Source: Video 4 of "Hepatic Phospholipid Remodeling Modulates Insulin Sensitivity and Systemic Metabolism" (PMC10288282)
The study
The authors delete Lpcat3, an enzyme that puts polyunsaturated fatty acids into membrane phosphatidylcholine, in mouse liver, and examine insulin signalling and metabolism. In isolated hepatocytes they follow fluorescent ligands at the cell surface.

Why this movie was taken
It belongs to a transferrin comparison set alongside the Cy3-insulin movies. According to its caption number, it shows primary hepatocytes from control (floxed, Lpcat3-expressing) mice on chow diet, given Alexa 568-transferrin (10 µg/mL) and imaged immediately by TIRF microscopy (561 nm laser, 100× objective), which detects fluorescence at the surface touching the coverslip. Bright spots are labelled transferrin; the colours appear to be a false-colour brightness scale (dark purple low, yellow-white high). Single panel. The printed clock runs from 0 to 199 s; camera integration time 50 ms. The white scale bar has no stated length. Unsure: the file order could suggest another video in the set, and no label in the frames names the ligand or genotype.

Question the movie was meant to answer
How does the labelled transferrin signal at the surface of control hepatocytes behave over time?

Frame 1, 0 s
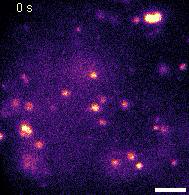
The hepatocyte is binding transferrin at the membrane it presses against the coverslip, the thin layer that TIRF excites. In liver cells, as in most others, iron-loaded transferrin binds transferrin receptor 1, and clathrin-coated pits gather the receptors and pinch inward, usually within about a minute. Acidic early endosomes then release the iron, and receptor and iron-free transferrin recycle to the surface within minutes. Because this uptake runs constantly without insulin, it can show whether a change in insulin behaviour reflects general endocytosis. Here the cells should still make Lpcat3, so their membranes set the normal baseline.

At clock zero the labelled transferrin is already concentrated in about twenty separate spots over a faint haze. The haze probably combines sparsely bound ligand, unbound ligand and cell autofluorescence. The spots differ widely in brightness, so they probably hold different numbers of molecules: the small ones could be receptor clusters in coated pits, and the larger, blurrier ones could be endosomes just beneath the membrane. The very bright elongated body away from most of the spots is too intense to be a single pit, and may be an aggregate or ligand stuck to glass. One frame cannot separate these; whether each spot stays, moves, dims or vanishes will help.

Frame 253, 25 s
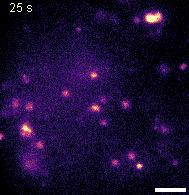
The transferrin-bearing structures hold their positions while most of them weaken. Nearly every spot seen at the start is still in place at 25 s, and no clear new spot has appeared, so these structures seem tethered, as receptor clusters in coated pits or docked endosomes would be, rather than travelling along microtubules.

The fading is shared but uneven. Many spots lose about 15 to 25% of their signal, the haze under the middle of the cell loses about a quarter and the haze nearer its margin about half, while a pair of spots and the large blurry structure next to it lose less than a tenth. Alexa 568 bleaching, with little fresh ligand replacing what is lost, probably explains much of this, but equal bleaching everywhere does not; sites may differ in illumination, depth or ligand release. The fading haze also makes freely exchanging ligand a less likely main source of it.

Two small spots lose more than their neighbours: the sharper member of a close pair drops abruptly near 14 s and then fades into the halo of its broader partner, and a faint isolated spot sinks into the haze between about 10 and 22 s. Internalization beyond the TIRF layer could explain these, but so could ligand release or the bleaching of a few dyes.

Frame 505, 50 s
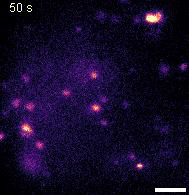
Individual transferrin-bearing structures now lose much of their signal abruptly, on top of the slow fading. The spot next to the compact bright one drops partway at 26 s. A spot standing alone beside the central group holds until 31 s, then falls to a faint remnant within about 2 s. At 36 to 37 s a third, near the compact bright spot, collapses to a dim, diffuse patch, and two fainter sites beyond it dim within the same second. The compact bright spot persists, as do most structures on the other side of the cell.

Losses spread over time are what clathrin pits would produce if each pinched off and carried its receptors deeper, out of the TIRF layer, although the three that coincide are not expected of independent pits and may be chance. The diffuse remnant would fit a vesicle slightly deeper, but this is weak evidence: no spot visibly travels away, and one-step bleaching of a few dyes or ligand release could look the same. No clear new spots appear, so recycling or fresh binding is not visibly replacing the losses.

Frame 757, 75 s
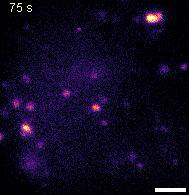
The hepatocyte keeps losing transferrin signal from individual sites while neighbouring sites hold. The spot at the top of the central group has already faded by more than a third when it halves at 70 s and, by 75 s, almost merges with the haze. Within half a second of it the compact bright spot, far away in the contact area, falls by nearly two thirds to a faint remnant. A third, below the large bright structure, drops by about half at 73 s. Adjacent spots barely change, so a focus shift or shared bleaching cannot explain these losses.

Clathrin pits could produce this by pinching off after about a minute at the surface, a typical lifetime in other cells (PMC2731173). But all three remnants stay in place and the first two collapse within about half a second, which suits stepwise bleaching of a few dyes at least as well as a vesicle sinking straight inward. The large, blurry structure persists, as expected of a docked endosome or long-lived clathrin patch holding many molecules. No clear new spots appear.

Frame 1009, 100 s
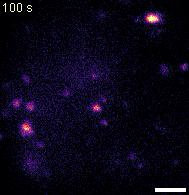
The hepatocyte's contact membrane keeps losing transferrin one site at a time. A spot in the central group holds until 92 s, then falls to a faint patch by 96 s without moving. A small isolated spot near the cell's upper margin fades out between 88 and 96 s, and another at the opposite side persists to 96 s but is nearly gone at 100 s. The very bright body loses its side lobe between 84 and 88 s, so it was probably at least two neighbouring deposits rather than one aggregate.

Pits pinching off still fit this staggering, but the lack of clear replacements now weighs against it. With 10 µg/mL transferrin supplied, newly forming pits should load with ligand and appear, unless ligand barely reaches the cleft under the cell. Stepwise bleaching or release therefore remains at least as likely. Sites still bright at 100 s have outlasted the small, roughly one-minute coated pits of other cells (PMC2731173), but coats seen to release vesicles in fibroblasts had a median lifetime near three minutes (PMC3062526), so persistence alone does not exclude working clathrin sites; docked endosomes or ligand stuck to glass also fit.

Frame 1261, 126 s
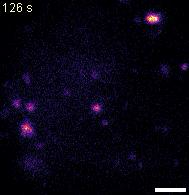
The hepatocyte's remaining transferrin sites now mostly fade slowly in place, and abrupt losses are fewer than in the preceding interval. One clear loss stands out: the faint companion beside the brightest site in the middle of the cell is visible at 104 s, then drops near 108 s and is gone by 113 s; a dim patch near the very bright body also drops at about 114 s. The brightest mid-cell site declines gradually by about a fifth and the large blurry structure by about a quarter, while the pair just above it hardly changes.

Gradual decline without movement fits many dyes bleaching within a lasting receptor cluster or docked endosome better than a pit pinching off, which would usually remove its signal within seconds. Yet the steady pair sits close to the large structure, under much the same light, so bleaching at one common rate is not enough; the large structure may also be releasing ligand or sinking slightly. Endosome acidification is an unlikely cause, because Alexa 568 is largely pH-insensitive and iron-free transferrin stays bound to its receptor at acidic pH. The companion could have been internalized, but a few bleaching dyes would look the same. Still no clear new spots appear, so recycling or fresh loading remains undetected at this surface.

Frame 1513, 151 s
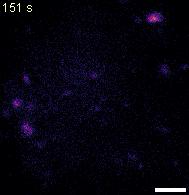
The hepatocyte loses transferrin from several sites in quick succession. The brightest mid-cell site collapses at 131 s, to under a third of its signal within about a second. The small spot beside it is gone, and one member of the persistent pair has dimmed sharply, both at 134 to 135 s, and a spot at the far edge drops by 143 s. Nearby sites hold, so focus is not the cause.

The mid-cell collapse weakens my bleaching-of-many-dyes reading, since independent dyes should fade gradually. Either its cargo left together, as in pit scission, or it held only a few dyes.

The very bright body loses about half of its signal at 144 s, within half a second, and the large blurry structure, after fading steadily, drops by over a third near 147 s; both persist. Partial loss suggests each contains several units, some bleached or released. The very bright body is an unlikely endocytic carrier, so abrupt loss alone does not prove uptake. Still no clear new spots appear.

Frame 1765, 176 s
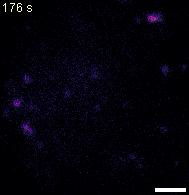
The hepatocyte enters a quiet phase: no transferrin site drops abruptly between 151 and 176 s, and the remaining ones at most dim slightly in place. The surviving member of the pair and the large blurry structure each lose only about a tenth, the very bright body about a fifth, and a site far from the central group does not measurably change. This pause suits a small number of remaining sites, each lost by a rare event, and shows that the sudden drops are not simply the last stage of one uniform fade.

The faint patches are informative: nearly all of those present at 151 s are still in the same places at 176 s. A freshly pinched-off vesicle would usually sink deeper or be carried away within seconds, so such stationary residues fit partly bleached clusters, docked endosomes or ligand stuck to glass better than whole sites leaving the membrane. Uptake of part of a site remains possible, because in fibroblasts about half of scission events leave the clathrin coat in place (PMC3062526). With still no clear new spots, transferrin cycling probably continues but is not demonstrated at this surface.

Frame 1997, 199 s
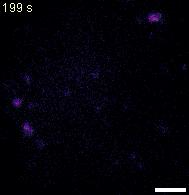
The hepatocyte ends the recording with few strong transferrin sites, and only one more drops clearly. A spot far from the central group, beside a fainter neighbour, holds to 180 s, falls to a weak patch by 184 s and is almost lost in the haze at 199 s. The neighbour remains, so this loss is local: pit scission, ligand release or bleaching of a few dyes could each explain it. The large blurry structure, the surviving member of the pair and the very bright body change only slightly.

Over the 199 s, the contact membrane shows a net, staggered loss of transferrin signal from largely stationary sites, with no convincing replacement. Coated-pit uptake could contribute, but these sites do not behave like a visibly cycling receptor pool, in which newly loaded pits should keep appearing. Bleaching and poor ligand access beneath the cell could hide that cycling. Separating uptake from bleaching would require a clathrin marker or a lower light dose, so the decline alone should not be read as an endocytosis rate.

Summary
Hepatocytes take up iron-loaded transferrin through transferrin receptor 1. Known steps are receptor clustering in clathrin-coated pits, scission, iron release in acidic endosomes, and return of receptor with iron-free transferrin to the surface. This movie samples only the membrane facing the coverslip and shows net signal loss there.

At 0 s, about twenty sites already carry signal over a faint haze. By 25 s most spots and the haze have faded, probably largely through Alexa 568 bleaching, but unevenly: a pair and the large blurry structure beside it barely dim. Individual sites also drop abruptly while neighbours hold: near 14 s, then at 26–37, 70–73, 86–100, 108–114 and 131–147 s, with a quiet phase from 151 to 176 s and one more clear loss at 182 s. About 20 of 24 clear starting sites show such a drop, many within a second, and a few coincide. The brightest mid-cell site collapses at 131 s. Most sites leave weak residues in place, and at 199 s only the large blurry structure, one member of the pair and the very bright body remain strong. I saw no convincing new spots and no travelling vesicles, so recycling was not visible.

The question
Partly answered. The labelled signal at the contact surface falls progressively over 199 s, combining uneven gradual fading with abrupt losses at mostly stationary sites. Comparing 0, 50, 100, 151 and 199 s shows the decline; the isolated site near the central group (31–33 s) and the mid-cell site (131 s) show abrupt loss beside persisting neighbours.

The movie does not show why the signal falls. Uptake, ligand release and bleaching all remain possible, so it gives no endocytosis rate. It also cannot show whether Lpcat3 or insulin matters: the knockout transferrin movie of this set shows fading and abrupt drops too, but one movie of each is not a comparison. The ligand and control genotype rest on the caption.

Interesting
1. Faint residues stay where bright sites collapsed; the site at the top of the central group, which halved at 70 s, still has one at 199 s. They could be docked endosomes, clathrin coats that survive scission (as about half do in fibroblasts, PMC3062526), or partly bleached ligand on glass. The persistence is fairly clear, its cause is not. Two-colour TIRF with clathrin and EEA1 markers, plus cell-free coverslips, would help.

2. Lost sites are not visibly replaced, despite 10 µg/mL ligand. In the knockout transferrin movie a few small spots do appear briefly after about 145 s, so this kind of recording can show arrivals. Transferrin may barely reach the cleft under this cell, or cycling may occur mainly elsewhere on the hepatocyte. The absence is moderately certain, since dim arrivals could be missed. Confocal imaging of the whole cell, or a bleach-and-recovery test, would distinguish these.

3. The haze fades along with most spots and is weak by 100 s. Freely exchanging ligand should be replenished, so much of the haze may be bound ligand or cell autofluorescence; some initial spots could be lipofuscin. This is tentative. Imaging before adding transferrin, and with excess unlabelled transferrin, would test it.

